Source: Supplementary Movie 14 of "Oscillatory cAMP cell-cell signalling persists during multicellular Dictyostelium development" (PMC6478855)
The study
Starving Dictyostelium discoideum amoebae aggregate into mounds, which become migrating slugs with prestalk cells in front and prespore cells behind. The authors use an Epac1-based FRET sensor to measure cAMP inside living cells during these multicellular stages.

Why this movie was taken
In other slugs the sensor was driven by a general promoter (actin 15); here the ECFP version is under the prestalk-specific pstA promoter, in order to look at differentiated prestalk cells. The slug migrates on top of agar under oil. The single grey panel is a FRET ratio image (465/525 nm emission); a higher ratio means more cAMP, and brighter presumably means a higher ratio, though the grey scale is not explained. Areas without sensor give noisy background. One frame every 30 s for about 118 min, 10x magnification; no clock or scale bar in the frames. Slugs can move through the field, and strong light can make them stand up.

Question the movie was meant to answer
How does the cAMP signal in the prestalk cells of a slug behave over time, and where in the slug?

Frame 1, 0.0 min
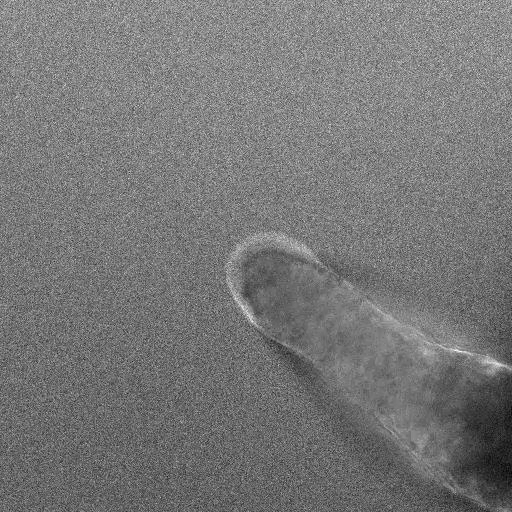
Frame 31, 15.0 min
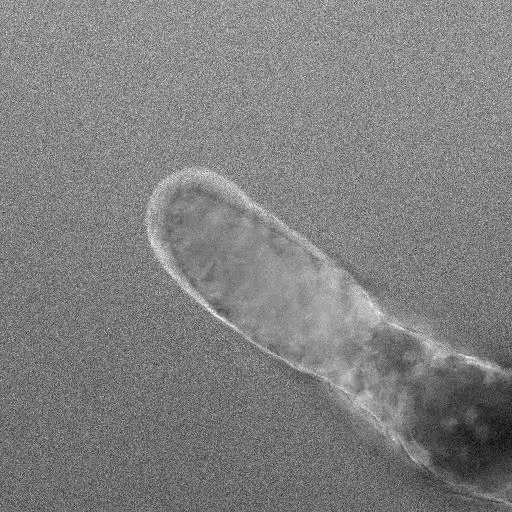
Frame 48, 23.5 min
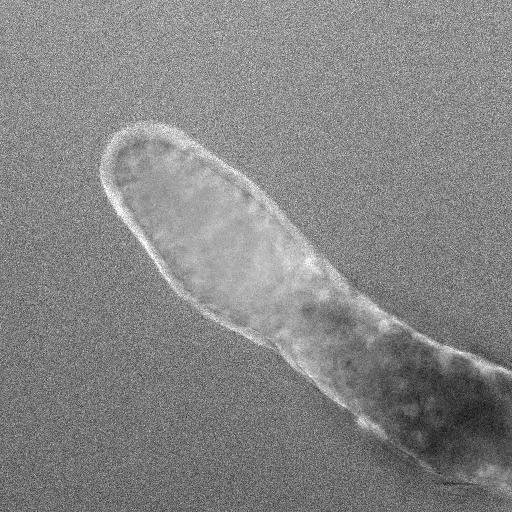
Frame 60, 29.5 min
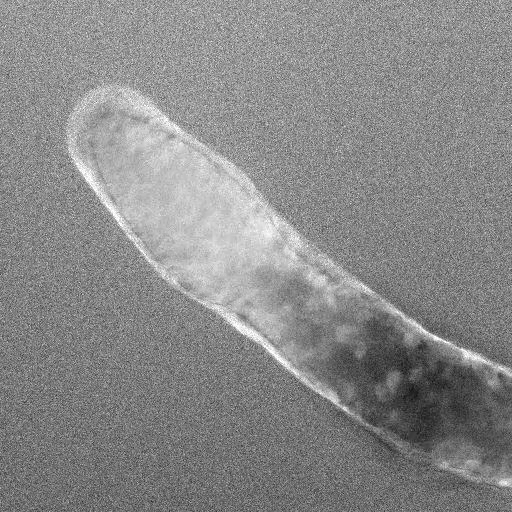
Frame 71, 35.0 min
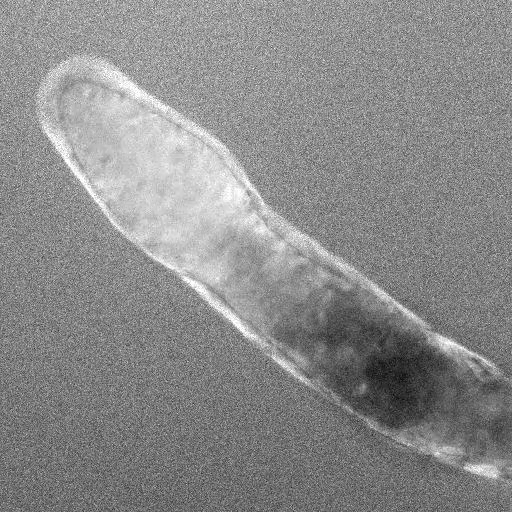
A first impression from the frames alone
The waveform is a slow climb with an abrupt fall, which raises a polarity question. Seen in frames: recoveries usually take longer than falls (for example a low at about 4-5.5 min, a peak at about 13 min, then a steep fall). Established: in aggregating cells cAMP rises quickly within each pulse. Inference: if brighter means more cAMP, slug prestalk cells accumulate cAMP slowly and clear it fast, unlike the aggregation pulse. If the displayed scale is inverted, the dark sweeps would be the cAMP pulses themselves. The background does not explain the grey scale, so this decides what the movie says.

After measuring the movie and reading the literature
Slug tip cAMP climbs slowly, drops fast
In the front of one migrating Dictyostelium slug the internal cAMP signal built up over several minutes and then dropped, in four of five cycles within about one minute; the same lopsided shape was measured in the tips of two other slugs and not in two aggregation movies.

Prestalk cells at the front of a Dictyostelium slug act as its organiser and are thought to be its cAMP pacemaker. The first reader saw the signal climb slowly and fall abruptly in the pstA-sensor slug, and asked whether the grey scale might be upside down.

First, what could not be tested. The movie does not resolve single cells, offers no raw channels, and contains no perturbation, so the cause is open. My Movie 5 stretch probably spans that experiment's temperature shift and was not split.

The waveform is real. I followed the advancing tip through frames 1-81. Four of five drops are mostly finished within a minute; the first is slower. After detrending, all four rises (1.7-4.9 min, 20-80%) exceed all four measured falls (0.4-0.6 min), a set that leaves out the slower first fall. The reader's own refutation was that detrending would make it symmetric. Slope skewness stays near -1.5 with no, linear, quadratic or cubic detrending. A symmetric wave with the same drift gives zero, and none of 5000 phase-scrambled traces reaches it. Region size and position do not matter within the tip. Background is flat at the falls, and a stationary region sees them too.

Polarity is settled by the paper. The scale bar puts white at high ratio, caffeine lowers the ratio and a permeable Epac activator raises it. The dark sweeps are falls in cAMP.

The useful part is the comparison. Two other slugs show the same sawtooth at the tip (-1.14, -1.09), making three of three measured. Nine regions of two aggregation movies do not (-0.04 to +0.46). Those pulses are near symmetric, so the reader's contrast is overstated. Against generality, a fourth slug's published tip trace (Fig 7d) looks irregular, and the asymmetry is weak at the neck and absent at the rear of this slug.

The authors invoke saturation for downward peaks, but a fixed sensor curve cannot turn a time-symmetric wave into a slow rise and fast fall. Cells rising out of step and falling together may contribute: small patches are less skewed. The tip also slows at each of the five falls, which could be biology but keeps a small movement risk alive.

The shape is visible in Figs 7b, 8c and 8f. I found no description of rise versus fall in the passages read or the searches. Another group saw no cAMP oscillations in 24 slugs. A direct test is faster two-channel imaging of single prestalk cells, with RegA inhibited after slug formation.

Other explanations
1. Inverted display. Against: scale bar, caffeine, 8-CPT-cAMP. About 0.02.
2. Drift. Against: unchanged by detrending; symmetric-plus-drift control about 0. About 0.01.
3. Sensor saturation (the authors' explanation for downward peaks). For: flattens tops. Against: a fixed monotone sensor curve cannot make a time-symmetric wave slow up and fast down (logic); assumed inverse curves leave -1.1 to -2.0. Against my reading: a crude saturating transform of Movie 5 traces gave scattered values, one of them -1.06 (five of six positive), so saturation can distort this statistic in noisy traces. About 0.05 as sole cause.
4. Movement, focus, tip lifting. For: the tip slows at all 5 falls (speed-ratio r about 0.75-0.79, speed leading about 1 min). Against: stationary ROI shows falls, background flat; no consistent sharpness drop; same shape in a confined slug. About 0.07.
5. Averaging: cells rise out of step and fall together. For: small patches are less skewed. Against: nearly all front patches still negative. About 0.2 as a major part.
6. Stage contrast is really a difference in conditions. The Movie 5 stretch used (frames 101-270) probably spans the 21 to 28 C shift marked near 77 min in Fig 2d; Movie 2 was sampled every 20 s; aggregate periods are mostly shorter. Against: Movie 11 has cycles of about 4.5 min, 30 s sampling and still shows the sawtooth; Movie 2 had no shift. About 0.2.
7. Promoter or strain. Against: in actin15 slugs too. About 0.03.
Rivals 5 and 6 can coexist with the main reading.

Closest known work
- Nearest: PMC6478855 (source, opened). Same movie; sawtooth visible in Figs 7b, 8c, 8f; reports period, origin, saturation. Left as new: only the measurement of rise versus fall, its survival of detrending, and the contrast of 3 slug tips with 2 aggregation movies.
- PMC6345914 (opened at passages): 24 migrating slugs with Flamindo2 showed no cAMP oscillations in 20 min, while movement oscillated at about 8 min. Same stage, conflicting on oscillation, no waveform to compare.
- PMC12824319 (opened at passages): asymmetric synthesis and decay between front and rear of one giant cell; not slugs, not rise versus fall.
- PMC10730084 (opened at passages): collective cAMP signalling at onset of aggregation; nothing on slug waveform in passages seen.
- PMC4938087, PMC9300675, PMC4332153: abstract openings only.
Older optical-density slug papers by this group did not appear in the searches and were not read.

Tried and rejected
- Detrending as a refutation: did not remove the effect.
- Inverted grey scale: rejected.
- Saturating transform on Movie 5: scattered (-1.06 to +2.44), exaggerates lowest points, inconclusive.
Results against or limiting the reading: first fall slow; rear -0.04 to +0.04 class, no asymmetry (0.04); neck weak; one front-edge patch +0.15; small patches weaker; Movie 11 body weak; Fig 7d tip irregular; last cycle of Movie 13 (about 52-56 min) looks near symmetric by eye.
- Frames after about 81 not used: tip leaves the field, head saturates.
- MOESM15 excluded: content does not match legend.
- Speed-cAMP link tested in one slug only; not claimed as general.
- Movie 5 was not split before and after the temperature shift; call limit reached.
- regA- and caffeine movies not opened (limit of five).

